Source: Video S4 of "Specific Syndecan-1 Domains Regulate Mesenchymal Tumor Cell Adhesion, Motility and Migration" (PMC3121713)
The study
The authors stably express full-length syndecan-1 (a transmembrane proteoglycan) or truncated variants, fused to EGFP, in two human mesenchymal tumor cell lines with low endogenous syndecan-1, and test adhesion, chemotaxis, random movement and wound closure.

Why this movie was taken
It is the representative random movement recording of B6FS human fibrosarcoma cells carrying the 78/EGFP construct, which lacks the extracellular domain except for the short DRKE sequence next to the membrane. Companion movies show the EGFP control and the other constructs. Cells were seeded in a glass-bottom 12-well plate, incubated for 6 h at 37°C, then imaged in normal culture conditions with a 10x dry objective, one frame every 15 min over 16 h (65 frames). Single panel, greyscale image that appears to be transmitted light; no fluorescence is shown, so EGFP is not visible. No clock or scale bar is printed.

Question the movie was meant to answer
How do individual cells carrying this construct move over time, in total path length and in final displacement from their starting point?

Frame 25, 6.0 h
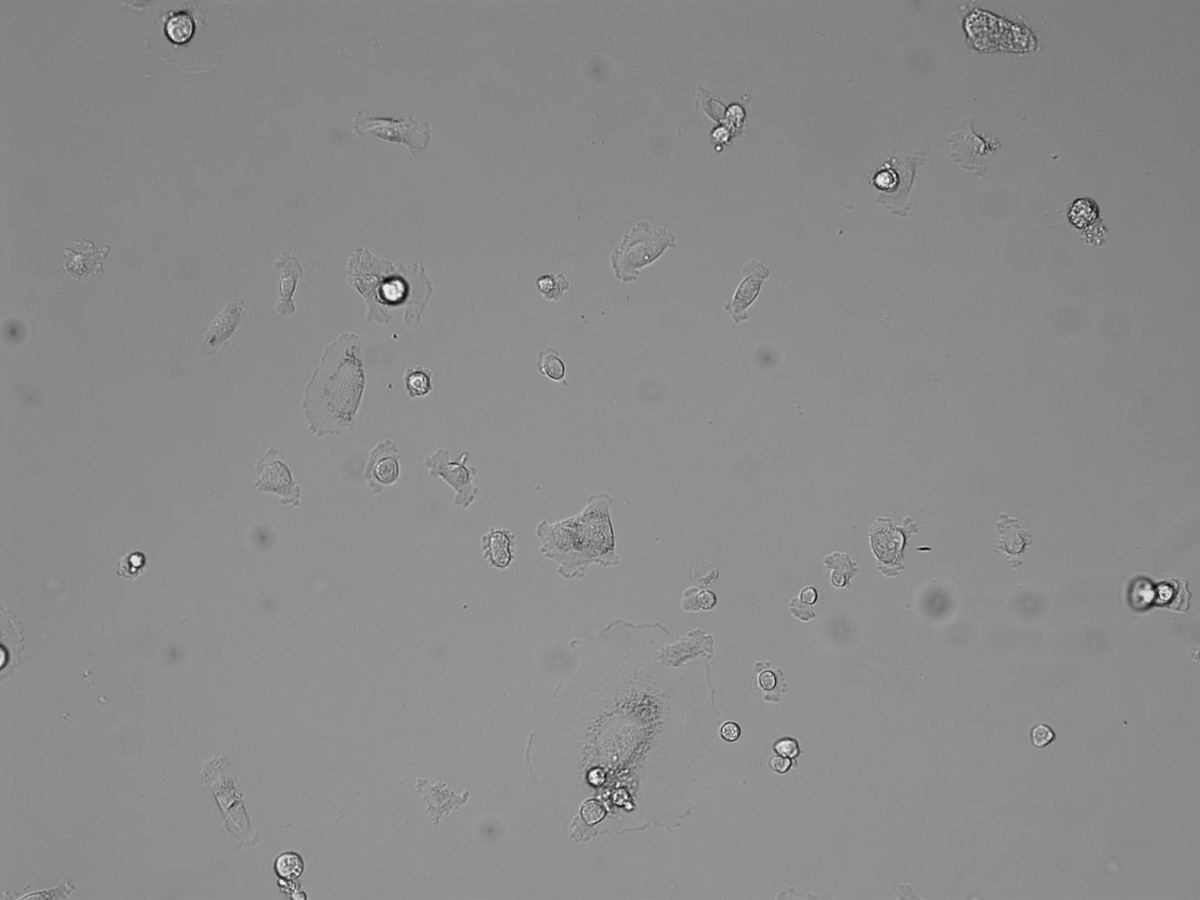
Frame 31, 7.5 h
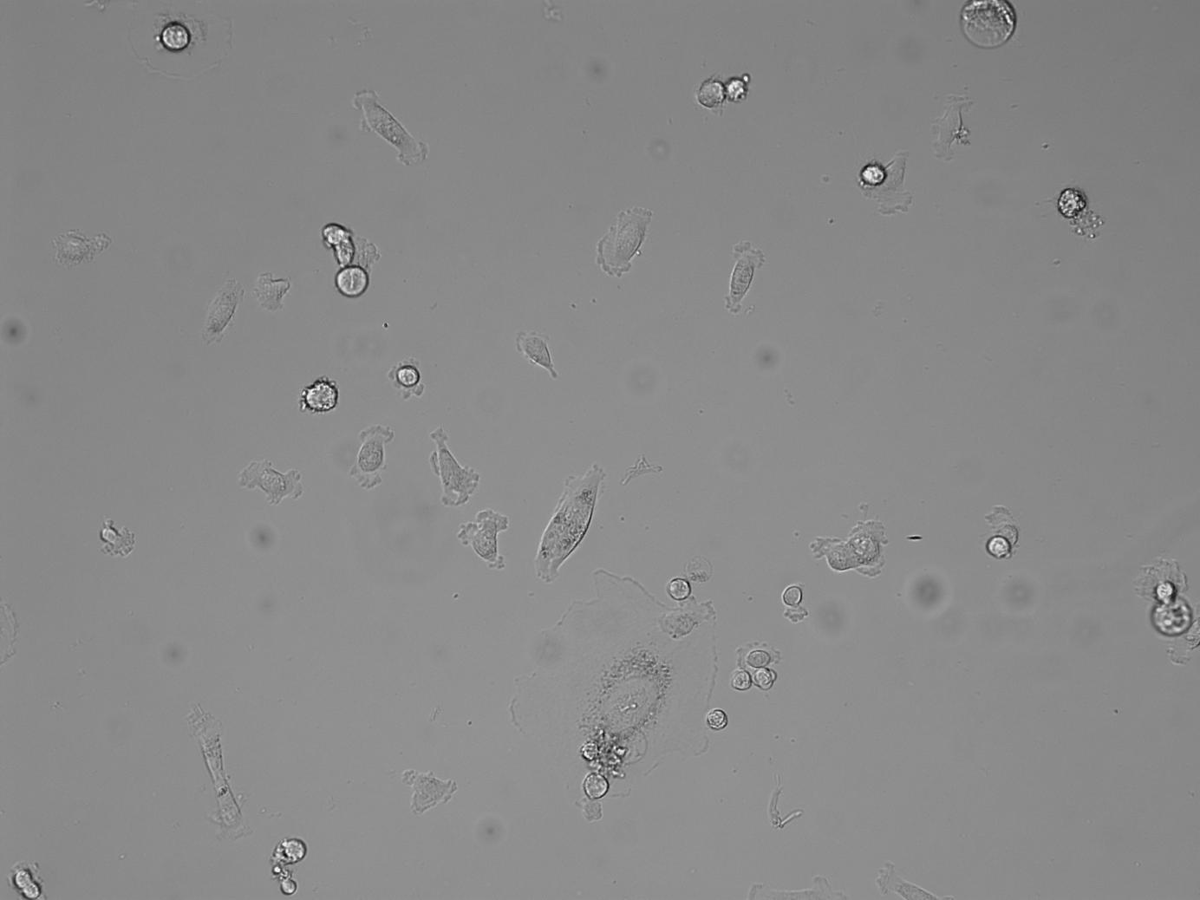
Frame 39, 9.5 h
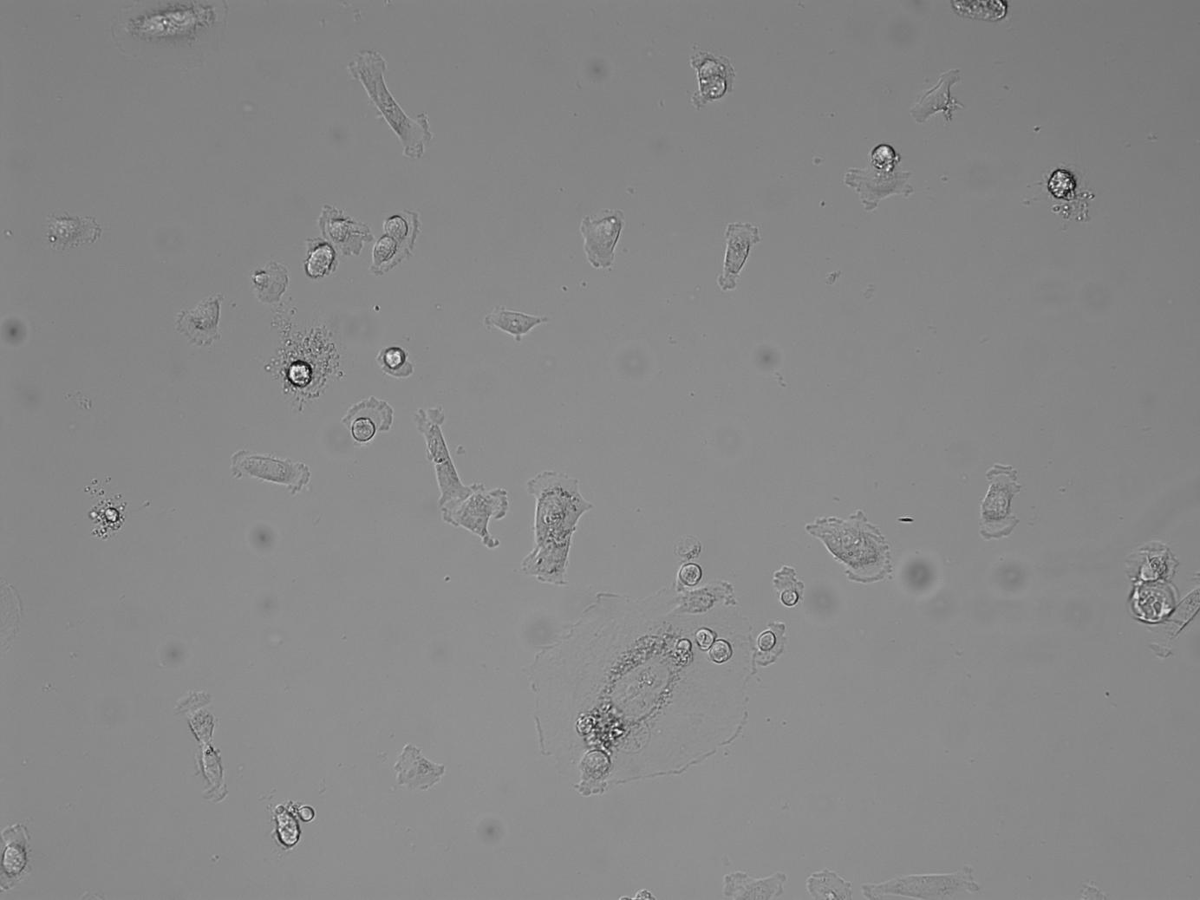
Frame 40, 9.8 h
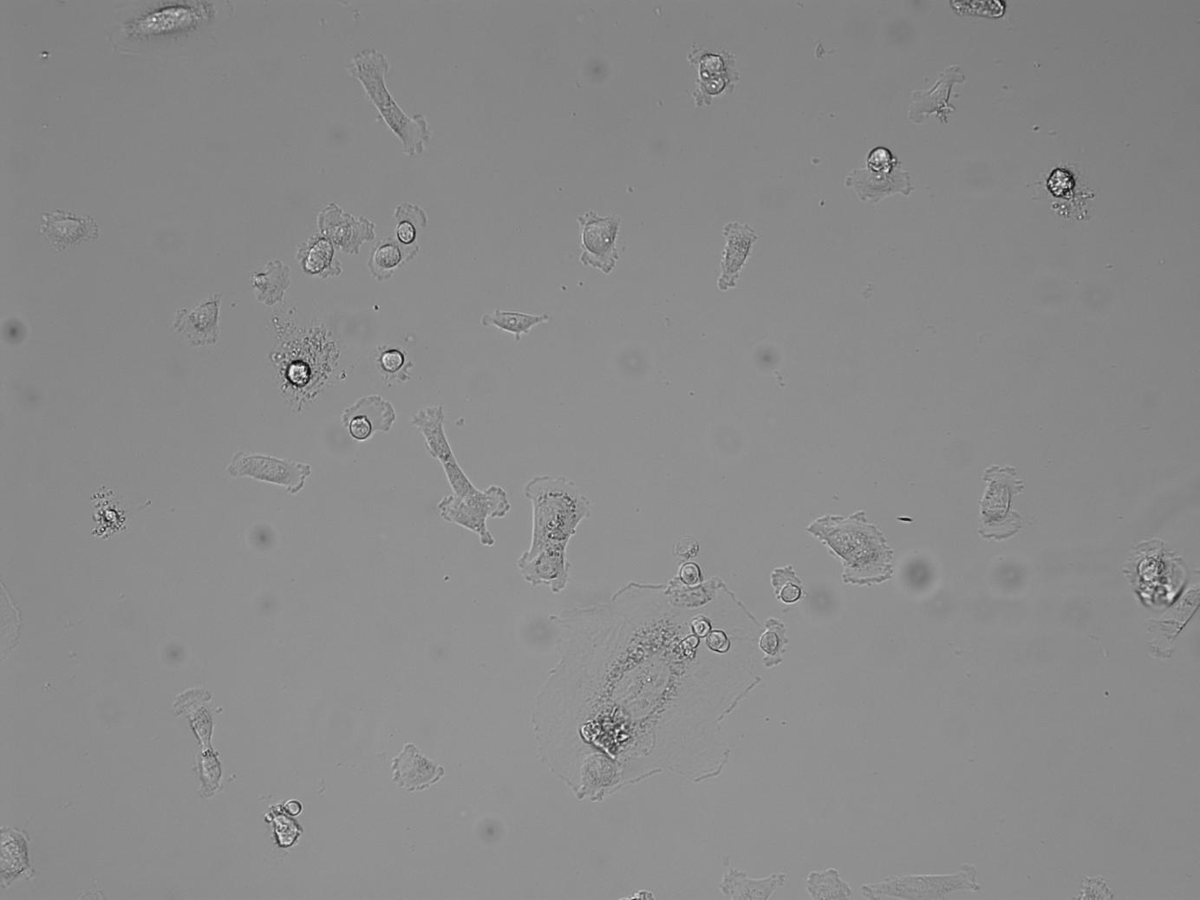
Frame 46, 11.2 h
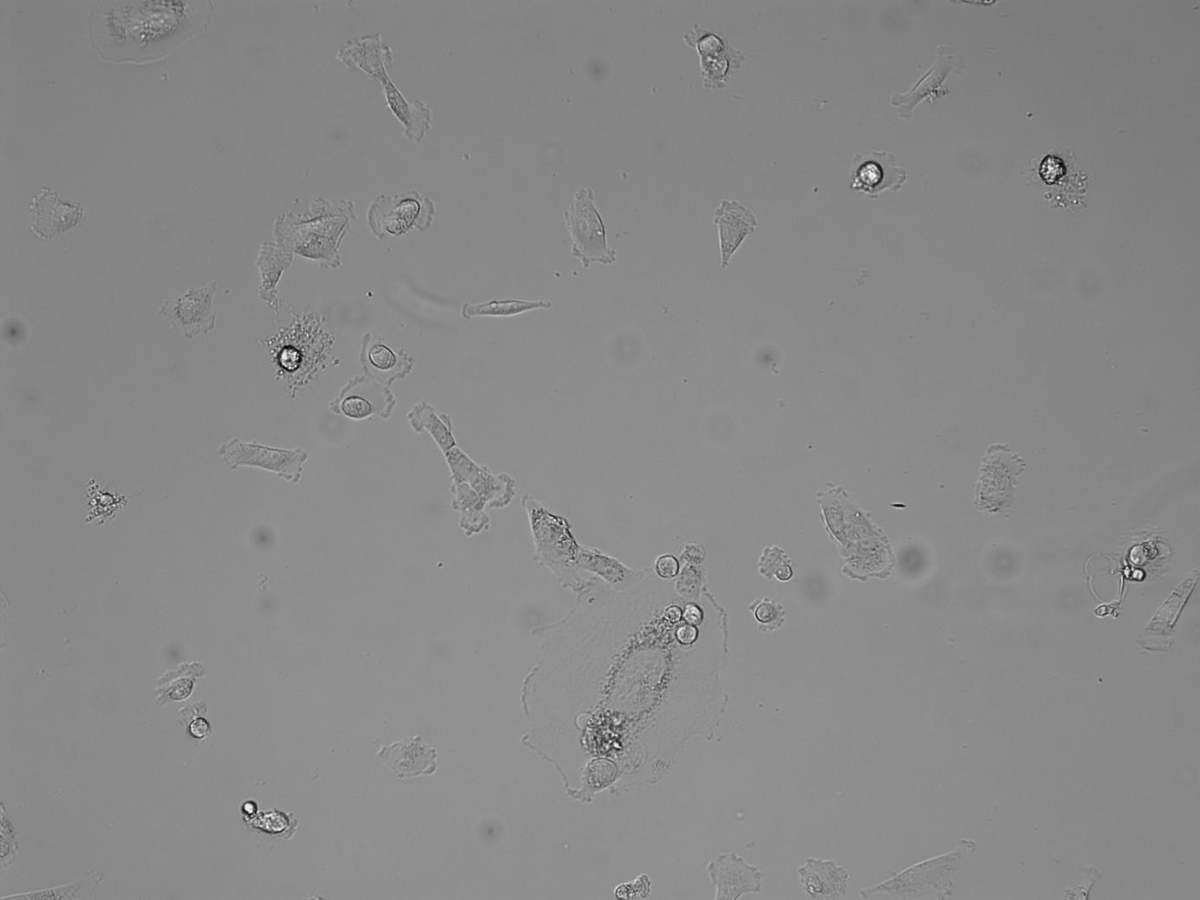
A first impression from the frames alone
Unspread round cells move inward once the giant cell's lamella passes under them. Seen: the lone sphere right of the giant stays nearly in place relative to the field until about 7.5 h. At 8.0-8.5 h the lamella margin lies beyond it, and by 9.0-9.5 h it has moved to the granular zone at the nucleus. A pair of spheres leaves its fringed neighbour and follows, while the neighbour stays at the margin. By 10.0 h the three form one tight group at the nuclear pole. Established: the dorsal surface of a lamella can carry attached particles rearward with actin retrograde flow. Inference: the giant may transport whole cells this way, whereas the spread neighbour resists because it grips the substrate. My 9.8 h note weakened this idea because the spheres shifted along the pole, but arrival at the nucleus followed by stopping is also what such transport predicts. Current, nuclear approach or pushing by neighbours could contribute.

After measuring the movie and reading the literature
Round cells gather at a giant cell's nucleus
On one giant tumor cell, three of three loose round cells shifted toward its nucleus within about an hour of its thin edge reaching past them, but whether the giant carried them is untested, and the same cell once let an attached clump move outward.

What needs saying first: no test in this movie shows that the giant cell carries the spheres. Depth, actin flow, beads and inhibitors are all missing, and the one repeat on the same giant was mixed.

What is seen is sound. In Video S4, 3 of 3 unspread round cells beside one giant cell shifted to its nuclear region after its thin edge reached past them; the pair moves together, so this is 2 independent events. After drift removal with 15 glass specks, the lone sphere was nearly still over frames 28-32, moved about 10 px inward when the margin ran through it, lay about 25 px inside the margin by 8.5 h, and reached the granular zone by 9.0 h. The pair showed no net approach in frames 32-35, then moved 16 and 20 px inward as the margin crossed it, while its fringed neighbour moved outward. By 10.0 h the three formed one group.

Several measurements go against simple inward conveyance. The nucleus supplied about 22 px of the lone sphere's approach, against 29 px of its own radial motion. Its fastest movement was mostly along the nucleus, and it came no closer afterwards. It had touched the margin for well over an hour without moving. One of the pair began to approach before clear overlap. The pair had jumped about 58 px on bare glass without any lamella, and steps of 24 px are not rare among round cells here. On the same giant a clump moved outward in frames 12-15 and inward in 15-18.

A common current is unlikely, since specks and 11 links of other round cells showed no shared direction. Clear repeats: 0 of 4 other movies. In one, a sphere passed from the rim over the nucleus to the rear, which shows riding but not steady inward transport.

The source paper's only figure of this assay plots path length and displacement, and the passages read do not mention this behaviour. Rearward carriage of edge-bound beads is well known, and the speeds fit lamellum flow under an assumed pixel size. Only the cargo, whole round cells, would be new. I put carriage by the giant at about 45%, and self-movement or jostling followed by capture at about 30%. Frequent z-stacks with inert beads would decide.

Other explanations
1. Round cells moved themselves, or were loose and jostled, and then caught on the giant (about 30%). For: pair B/C jumped about 58 px on bare glass between frames 28 and 29 (by-eye reading; identity of the pair inferred); automatically linked round-cell steps elsewhere have median 3.7, 90th percentile 20.5, 95th 29.5 px, with mislinks inflating the tail (513 steps), so 24 px is not exceptional. Against: A was nearly still in frames 28-32, and both events changed at margin crossing.
2. Nuclear approach and reshaping alone (about 10%). For: it supplied about 22 px of A's approach. Against: A, B and C each had about 23-29 px of own inward motion relative to glass.
3. Pulling by tethers or pushing by neighbours or debris (about 10%). For: B, C and D move together at 35->36; strands at 37-41; a string-like object touches A at frame 34. Against: A first moved at 32->33, before the string; strands to D would pull outward.
4. Current, drift or tracking artefact (under 5%). Against: static specks, no common vector.
5. Engulfment. Not seen: spheres are still distinct at the pole at frames 58-65; not excluded as the purpose of the contact.

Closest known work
Nearest, opened: PMC5299216: poly-D-lysine beads at the lamellipodial edge of 3T3 fibroblasts move nucleus-ward at about 46 nm/s, equal to RFP-actin. Same: an object at the edge moves toward the nucleus. Differs: 1 um inert beads, drugs and actin imaging; here whole cells roughly 15 times wider (assumed scale), mainly tangential late path, no mechanism test. What is left as new is only the cargo: whole round cells, 2 independent events.
PMC2535565 (opened): lamellum flow 0.05-2.5 um/min; gives the speed range only.
PMC2518865 (abstract only): virus particles move directionally along actin-rich protrusions; far smaller cargo.
PMC12849310 (abstract only): detached Dictyostelium, surface particles do not follow cortical flow; speaks against assuming carriage.
PMC5505699 (abstract only): mitotic entosis; uptake not seen here.
Eight searches found no report of a spread cell carrying whole round cells across its lamella; this is a limited search of titles and abstracts.

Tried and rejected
Automatic ring-template tracking failed for A after frame 35 and for B/C; replaced by gridded manual reading. Whole-field current rejected with specks and other round cells. The S3 giant is defocused; the S1 clumps were already by the nucleus, so neither is a usable repeat. The early clump on the S4 giant gave a mixed result. Two smaller spread cells in S4 showed no comparable carriage. "Sorting by grip" dropped as a claim: one neighbour only.

